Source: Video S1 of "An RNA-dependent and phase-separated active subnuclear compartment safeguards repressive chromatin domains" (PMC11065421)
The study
The authors image BAZ2A, an RNA-binding, chromatin-associated protein, in the nuclei of mouse embryonic stem cells (E14 line) grown in 2i medium (MEK and GSK3 inhibitors plus LIF), and examine how its distribution relates to RNA, chromatin and gene expression.

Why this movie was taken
It is part of the basic description of BAZ2A in living, untreated cells. BAZ2A is seen in bright nucleoplasmic puncta, which the authors call BAZ2A bodies. Green is BAZ2A tagged with monomeric GFP, most likely the line with the tag on the endogenous gene (the video legend does not name the line). Single panel, live confocal imaging (63x oil objective, 37°C, 5% CO2), close-up view; there is no DNA or nuclear-outline marker. Scale bar 2 µm, so the field is about 7.6 µm wide. 88 frames; the frame interval and total duration are not given, and no clock is printed.

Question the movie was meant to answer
How do the BAZ2A bodies behave over time in living cells, in position, shape, number and brightness?

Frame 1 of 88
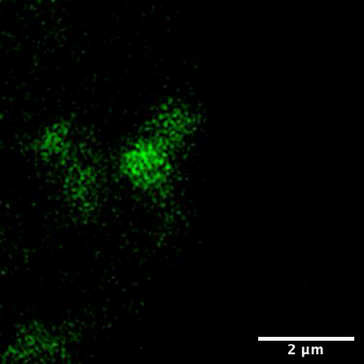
BAZ2A is concentrated in several bodies inside what is probably one embryonic stem cell nucleus, and a sparser pool lies between them. From other work, BAZ2A (also called TIP5) pairs with the remodelling ATPase SNF2H, binds RNA through its TAM domain and reads histones through its PHD finger-bromodomain module. In differentiated cells it helps silence ribosomal genes, while in ground-state stem cells it has been linked to genome organization and gene repression outside the nucleolus. Bodies like these could form by multivalent RNA and protein binding, by clustering on chromatin, or by both. The movie asks whether they stay put, change shape, fuse, split or exchange material.

At the start, the richest body is roundish and about 1 µm across, with a dimmer lobe joined to it toward the edge of the signal. Two weaker, irregular accumulations sit 1–2 µm deeper in, and another is cut off by the field. BAZ2A signal stops abruptly beyond the lobe, probably at the nuclear border, though no marker confirms it. The lobe could be a neighbour touching or merging, a part splitting off, or a separate body overlapping in depth; one frame cannot decide. Grain inside the bodies is largely photon noise, so it is not evidence of substructure.

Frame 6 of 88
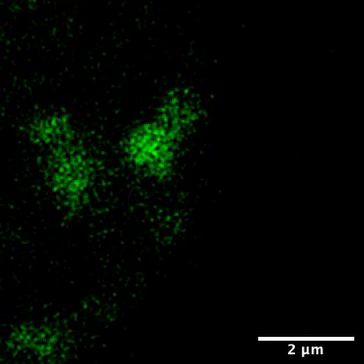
The BAZ2A bodies keep their identity and rough arrangement over these frames, while BAZ2A signal strengthens in one of them. The richest body stays compact and its dimmer lobe stays attached, neither rounding up into it nor separating, so there is no sign yet of rapid liquid-like coalescence. Both move about 0.3 µm the same way, and the other bodies follow to differing extents, so much of the motion is probably the nucleus drifting or turning.

The lower of the two deeper accumulations changes most: from frame 4 it looks fuller and stronger, and BAZ2A signal now fills much of the gap to its neighbour, though their centres remain about 1.2 µm apart. BAZ2A may be gathering there from the surrounding nucleoplasm, or the body may simply have moved further into the focal plane. A single optical section cannot separate these, so the bridge is not yet evidence of fusion.

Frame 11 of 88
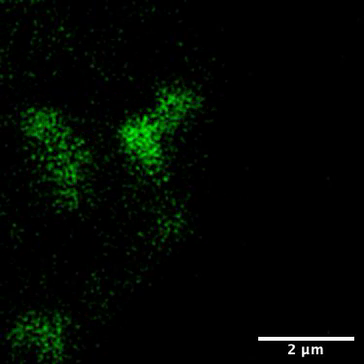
The BAZ2A bodies keep their number and arrangement, while the earlier build-up in the lower deep accumulation does not last. That body is fullest around frames 6–7, then becomes more diffuse from frame 8. BAZ2A between it and its upper neighbour thins in frames 8–9 and partly returns by frame 11, without the pair drawing together or rounding up. Such a reversible change weakens the idea of steady recruitment or fusion. Movement through the focal plane is the simpler explanation, although BAZ2A exchange with the nucleoplasm remains possible.

The richest body and its lobe remain about 1 µm apart, centre to centre, joined by a dimmer neck. A freely flowing droplet pair would tend to coalesce, so they may be separate bodies anchored to chromatin or held by an RNA-protein network, or simply overlapping in depth; without a known frame interval, slow fusion is not excluded. Most bodies shift 0.2–0.3 µm in broadly the same direction, again suggesting mainly nuclear motion.

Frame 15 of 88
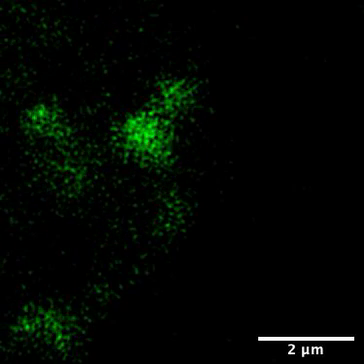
The lower of the two deeper BAZ2A bodies loses about 40% of its signal over these frames while its neighbours hold theirs. It is still a recognisable, elongated accumulation at frame 12, patchier from frame 13, and at its weakest so far at frame 15, when BAZ2A there is diffuse but still several times denser than in the surrounding nucleoplasm. Its upper neighbour and the richest body keep their strength, so bleaching alone would not explain such a local loss. BAZ2A may be dispersing into the nucleoplasm as the body loosens, or the body may be leaving the focal plane through its own motion or a slight nuclear tilt. Given its earlier rise and fall, I still favour movement in depth, but dissolution is not excluded.

The small accumulation near the presumed nuclear border, below the richest body, becomes clearer around frames 13–14. That a neighbouring site gains as this one fades fits tilt better than general loss. The richest body keeps its width and its lobe stays joined about 1 µm away, so there is still no fusion or split. Most bodies shift another 0.1–0.2 µm, consistent with continued nuclear drift.

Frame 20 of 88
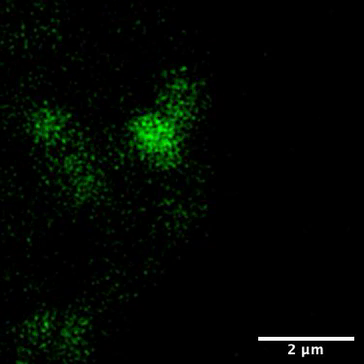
The lower of the two deeper BAZ2A bodies stops fading and holds at roughly half its strongest level. It stays patchy through frames 16–18 and looks a little more defined at frames 19–20, about where drift would carry it, but the gain is hardly larger than the frame-to-frame scatter, so I would not call it a recovery. A body that dims in a step and then persists has not simply dissolved. Either part of it now lies outside the focal plane, or it has shed some BAZ2A and kept the rest on a lasting chromatin or RNA scaffold.

The small body near the presumed nuclear border, below the richest one, becomes more diffuse from about frame 18. The body at the field edge loses perhaps a sixth of its signal and is patchier by frame 20. Its apparent two halves are too close to photon noise to call a split. The richest and upper deep bodies stay strong, so these local losses again fit slight tilt better than general bleaching.

The richest body and its lobe remain about 1 µm apart, so the pair still resists coalescence. The main bodies shift 0.2–0.3 µm, in somewhat different directions, again suggesting mainly nuclear motion with some turning or tilt.

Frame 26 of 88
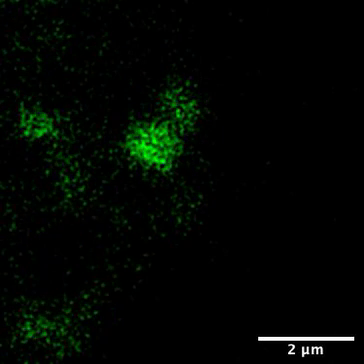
The BAZ2A bodies keep their identities, but the nucleus is not moving as a rigid sheet. The upper deep body drifts about 0.2 µm further inward, while the richest body and its lobe shift together by about 0.25 µm in a different direction. The distance between the richest body and the upper deep one therefore grows, unevenly, from about 2.2 to 2.3–2.4 µm. In-plane drift or turning alone would preserve it, so tilt, nuclear deformation or independent chromatin movement probably contributes.

The lower deep body holds its level through frame 23, then loses more than a third of its signal by frame 26, while its upper neighbour stays compact and equally strong. The loss comes in steps and leaves the neighbour untouched, which fits further movement out of the focal plane, though BAZ2A release from that one site could look similar.

The richest body and its lobe stay about 1 µm apart and joined, still without coalescing. BAZ2A in the body at the field edge no longer shows two distinct halves by frame 26, supporting the earlier caution against calling a split.

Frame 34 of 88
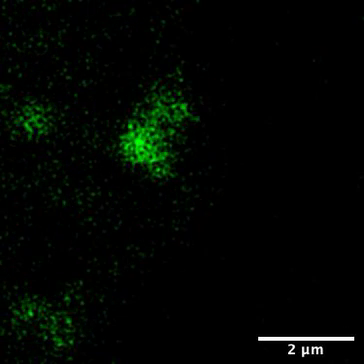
The richest BAZ2A body and its lobe begin to draw together without rounding into one. Their centres, about 1 µm apart until now, are about 0.95 µm apart around frames 29–32 and 0.9 µm by frames 33–34. The lobe is narrow and weak around frames 30–31, then broader by frames 33–34, with BAZ2A filling more of the notch. The total BAZ2A in the pair does not change. This could be the start of a slow merger, but two linked bodies tilting in depth would also look closer. Slow, slight shortening with an irregular outline still favours chromatin anchoring or a stiff RNA-protein network over a freely flowing droplet.

The lower deep body fades to little more than nucleoplasmic haze by about frames 31–34, the small body near the presumed nuclear border is almost lost, and the upper deep body abruptly weakens by about a quarter at frame 33. The richest pair and the nucleoplasmic pool do not dim with them, so general bleaching is a poor explanation; tilt out of focus or local BAZ2A release is likelier. The body at the field edge again looks two-part by frame 34, about 0.7–0.9 µm apart. Because this has come and gone before, I would not call it a split.

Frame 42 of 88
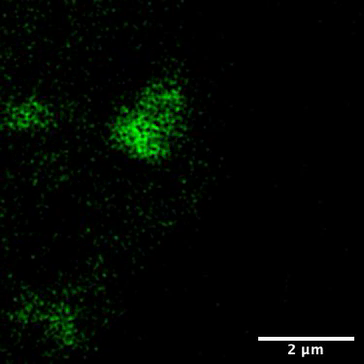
The richest BAZ2A body and its lobe stay closer than they were at the start, with centres about 0.85–0.9 µm apart, but do not merge into one rounded body. The pair is now less deeply notched overall, though the notch differs from frame to frame by about as much as photon noise allows, so I read no filling or reopening into single frames. Modest shortening that then holds fits a viscous or tethered pair, or two linked bodies shifted slightly in depth, better than a freely relaxing droplet.

The upper deep body stays about a quarter weaker through frame 39, then regains its earlier strength by about frame 41. A loss and full return at one site, while the richest body holds, cannot be lasting bleaching and points to movement through the focal plane, although BAZ2A exchange could look similar. The lower deep body does not return with it and remains haze, so either it lies well out of focus or its BAZ2A has dispersed.

The richest and upper deep bodies move about 0.2 µm in broadly the same direction and keep their roughly 2.4 µm spacing, so this is probably shared nuclear or chromatin movement. The body at the field edge follows little; BAZ2A there is diffuse around frames 37–38, then stronger and two-part from about frame 39, still not a convincing split.

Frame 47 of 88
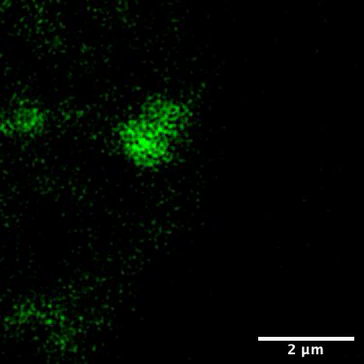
The richest BAZ2A body and its lobe draw closer still, continuing a shortening that was already under way. Their centres go from about 0.9 µm apart at frames 42–44 to just under 0.8 µm by frames 46–47, against about 1 µm early in the movie. BAZ2A in the neck between them becomes denser and the outline loses most of its notch, but it has not rounded up. Gradual shortening with a filling neck is what a slow merger would produce, so it weakens my case for a rigid, anchored pair. Two linked bodies tilting in depth would also look closer in one optical section, and only persistence would separate the two.

The upper deep body stays compact and undimmed, about 2.5 µm from the richest body, so their wider arrangement holds. BAZ2A in the body at the field edge is more patchily spread by frame 47, with its two parts poorly resolved, but its total signal is little changed. The lower deep body has not recovered from haze. As its neighbours keep their BAZ2A, focus or local dispersal is a better explanation than bleaching.

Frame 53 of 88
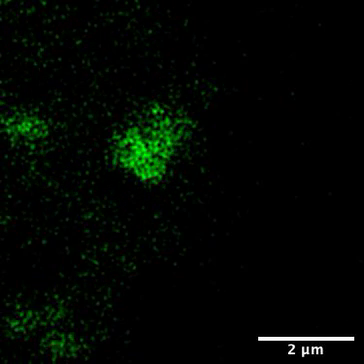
The richest BAZ2A body and its lobe stay close but do not go on to merge. Their centres remain about 0.75–0.85 µm apart throughout, so the shorter arrangement is holding rather than progressing. The lobe looks narrower and stronger around frames 48–50, then broader but weaker by frame 53, and the pair is still irregular and unrounded. A merger that has slowed, perhaps because chromatin resists it, would look like this; so would two linked bodies overlapping partly in depth.

BAZ2A in the core of the richest body is at its strongest around frames 48–49 and returns to about its usual level by frame 53, while the pair's total signal barely changes. This probably reports the core passing through best focus, and the upper deep body does not fade, so there is no sign here of general bleaching. The richest body drifts about 0.3 µm and the upper deep body somewhat less, keeping their roughly 2.5 µm spacing.

The body at the field edge looks joined at frames 48–49, then two-part again by frame 53, about 0.9 µm apart. That is no wider than it has appeared before, so it is not a convincing split.

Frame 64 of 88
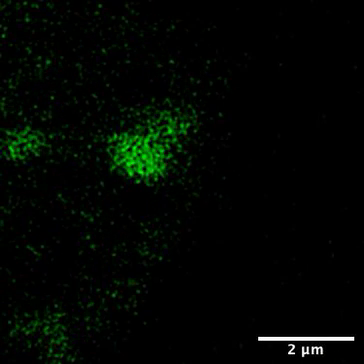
The richest BAZ2A body and its lobe swing as a linked pair. Their axis turns by about 20° around frames 54–57, when they are most compact, about 0.75 µm apart, and then turns back as they lengthen to about 0.85 µm. Two parts that swing together and return are probably joined or held on the same piece of chromatin, and the re-lengthening shows that the shortening so far is not a one-way merger.

The upper deep body moves largely independently of the richest one. It shifts about 0.35 µm, mostly by frame 61, while the richest body shifts only about 0.1 µm. Because this motion runs sideways to the line joining them, their spacing stays near 2.5 µm. Nuclear turning could do this, but the body at the field edge moves less than a rigid turn predicts, so nuclear deformation or local chromatin movement probably contributes.

The presumed nuclear border, marked only by where the nucleoplasmic BAZ2A pool ends, now lies further from the richest body beyond its lobe than at the start, roughly 2.5 instead of 1.8 µm. A nucleus turning, tilting or flattening would widen the section this way.

BAZ2A in the field-edge body falls from a high around frames 54–55 to an irregular, diffuse patch by frame 64, so the separation at frame 53 was not a lasting split. The lower deep body does not recover.

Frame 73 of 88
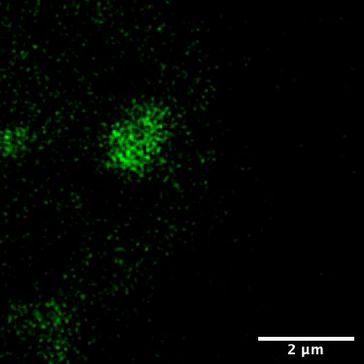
The richest BAZ2A body and its lobe close up again, to a spacing they have reached before. Through frames 65–72 they are an elongated, unequal pair about 0.85 µm apart, with the lobe broad and weak at frame 67 and clearly offset by a notch at frame 69. At frame 73, BAZ2A fills most of that notch and is spread more evenly, and the centres are about 0.75 µm apart, so the pair reads as one oval accumulation, about a tenth shorter end to end than at frame 71. The lobe's outer edge has moved inward, away from the presumed nuclear border.

Fusion with mixing of BAZ2A could produce this. So could two linked bodies rotating to overlap in depth, which suits the abruptness and the earlier closings around frames 46–47 and 54–56, both of which relaxed; only persistence and further rounding would favour fusion.

The core of the richest body is now slightly dimmer than earlier, although the nucleoplasmic BAZ2A pool around it is not, so uniform bleaching does not explain it; focus or a net loss of BAZ2A from the body could. The upper deep body shifts up to about 0.3 µm and is now partly cut off by the field, so its apparent shrinkage is not evidence of BAZ2A loss. The field-edge body stays irregular and only intermittently two-part.

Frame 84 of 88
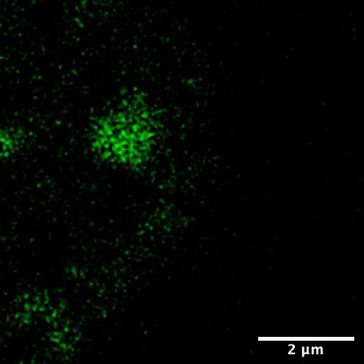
The richest BAZ2A body and its lobe stay compact, and the lobe now largely fades as a distinct part. Their centres hold at about 0.75 µm through frame 80, with a dimmer shoulder on the lobe side at frames 75, 80 and 82 and a more unified look at frames 77 and 79. By frames 83–84 most BAZ2A lies in one broad accumulation, about 1.7 by 1.5 µm, with a weak, uneven projection where the lobe was. The lobe's share of the pair's BAZ2A drops from about a fifth to about a tenth. This closing lasts longer than earlier ones, which makes slow, incomplete fusion more plausible. However, the pair's total signal falls by roughly a tenth and its core does not strengthen, so some of the lobe's BAZ2A is missing from the section. The lobe sliding partly out of the focal plane, or losing BAZ2A, fits that better than fusion alone.

The pair drifts about 0.2 µm inward, and the presumed nuclear border beyond it is now roughly 2.7 µm from the richest body, compared with about 1.8 µm at the start. The widening nuclear section makes tilt or flattening a real contributor. A faint accumulation near the border, below the richest body, is visible again by frames 81–84, about where the earlier small body was. The upper deep body moves further out of the field. BAZ2A in the field-edge body again resolves into two linked parts, about 0.9 µm apart, which repeats its earlier reversible changes rather than showing a split.

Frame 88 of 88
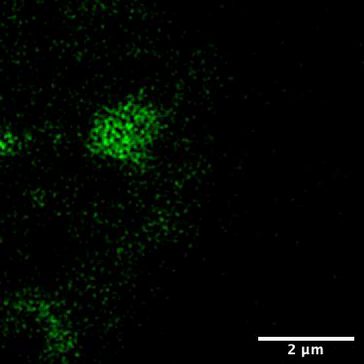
The richest BAZ2A body ends the movie as one broad accumulation, with its former lobe no longer resolved as a separate part. Its outline is slightly oval throughout these frames, 10–20% longer than wide, and at frames 87–88 BAZ2A is again denser on the interior side, with a dimmer shoulder toward the presumed nuclear border. The lasting compactness keeps slow fusion plausible, but the asymmetry means full mixing is not shown, and overlap in depth or loss of the lobe from the section would look similar.

The small body near the border, below the richest one, has come back. It is about as strong at frames 85–88 as it was around frames 13–16, tightest at frame 87, after being almost absent in the middle of the movie. Its return near the same place fits a lasting site moving through focus, though a newly loaded body cannot be excluded. BAZ2A in the field-edge body forms a continuous bent arc, again arguing against a split; the lower deep body shows no convincing recovery.

Overall, the main BAZ2A bodies are long-lived across these frames, move by tenths of a micrometre and change shape slowly, partly reversibly. The nucleoplasmic BAZ2A pool does not dim while the richest body loses some strength and the lower deep body vanishes, so uniform bleaching does not explain those losses. This suits chromatin- or RNA-linked assemblies, but it does not exclude molecular exchange or slow liquid-like behaviour.

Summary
BAZ2A in this embryonic stem cell nucleus is held in a few long-lived bodies with a sparser nucleoplasmic pool between them. From other work, BAZ2A binds RNA and chromatin, so such bodies could be built by multivalent RNA-protein contacts, by clustering on chromatin, or by both; this movie does not separate these. The richest body persists through all 88 frames. It and its dimmer lobe stay about 1 µm apart until around frame 28, shorten to about 0.75–0.8 µm by frames 46–56, relax to about 0.85 µm, then close again from frame 73; by frame 88 the lobe is no longer resolved. Slow fusion, overlap in depth, or loss of the lobe from the section could explain this. The lower deep body peaks at frames 6–7, falls to about half by frames 13–15, holds there until frame 23, then falls to haze by frames 31–34 without return. The bodies drift by tenths of a micrometre. The presumed nuclear border recedes from the richest body, from about 1.8 to 2.7 µm beyond its lobe, so the nucleus probably tilts, turns or flattens. No frame interval is given, so rates are unknown.

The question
The movie answers this partly. In position, the main BAZ2A bodies keep their arrangement while drifting, and the richest and upper deep bodies stay about 2.3–2.6 µm apart from frame 26 to 64. In shape, they are irregular; the richest pair shortens slowly, with a partial reversal, and swings by about 20° and back around frames 54–57. In number, no split is convincing; the field-edge body alternates between one and two parts (frames 34, 53, 59–60, 84, 88). One possible merger, of the richest body with its lobe, is unproven. In brightness, the lower deep body is lost, the core of the richest body dims by about a sixth, mostly after frame 53, and the upper deep and field-edge bodies hold. The small body near the border fades and returns at its early strength. The nucleoplasmic pool does not dim; it rises in this section. Uniform bleaching therefore does not explain the losses, but one optical section cannot separate BAZ2A release from focus change, and molecular exchange was not measured.

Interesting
First, the richest body and its lobe take some 50 frames to close by about a quarter of a micrometre, and partly reopen on the way. This could mean a viscous or chromatin-tethered assembly that merges slowly; in simulations of nucleoli, the chromatin network likewise hinders droplet coalescence (PMC8613291). I have low confidence, because the lobe may be leaving the section: the pair's total BAZ2A falls slightly as the lobe disappears. Fast, timed z-stacks, plus half-body photobleaching to test internal mixing, would help.

Second, the lower deep body disappears in steps while nearby bodies keep their BAZ2A and the nucleoplasmic pool rises. It may have released BAZ2A into the pool, or moved out of focus as the nucleus tilted; the upper deep body's fade and return (frames 33–41) and the border body's late return favour focus. Volumetric imaging with a second, constant chromatin label at the site would separate these.

Third, the upper deep body shifts about 0.35 µm between frames 53 and 64 while the richest moves about 0.1 µm, with spacing almost unchanged. Bodies may follow local chromatin domains as well as whole-nucleus motion. I am moderately sure the motion differs, but unsure why. Tracking bodies alongside labelled loci and the nuclear envelope, with and without RNA depletion, would test this.

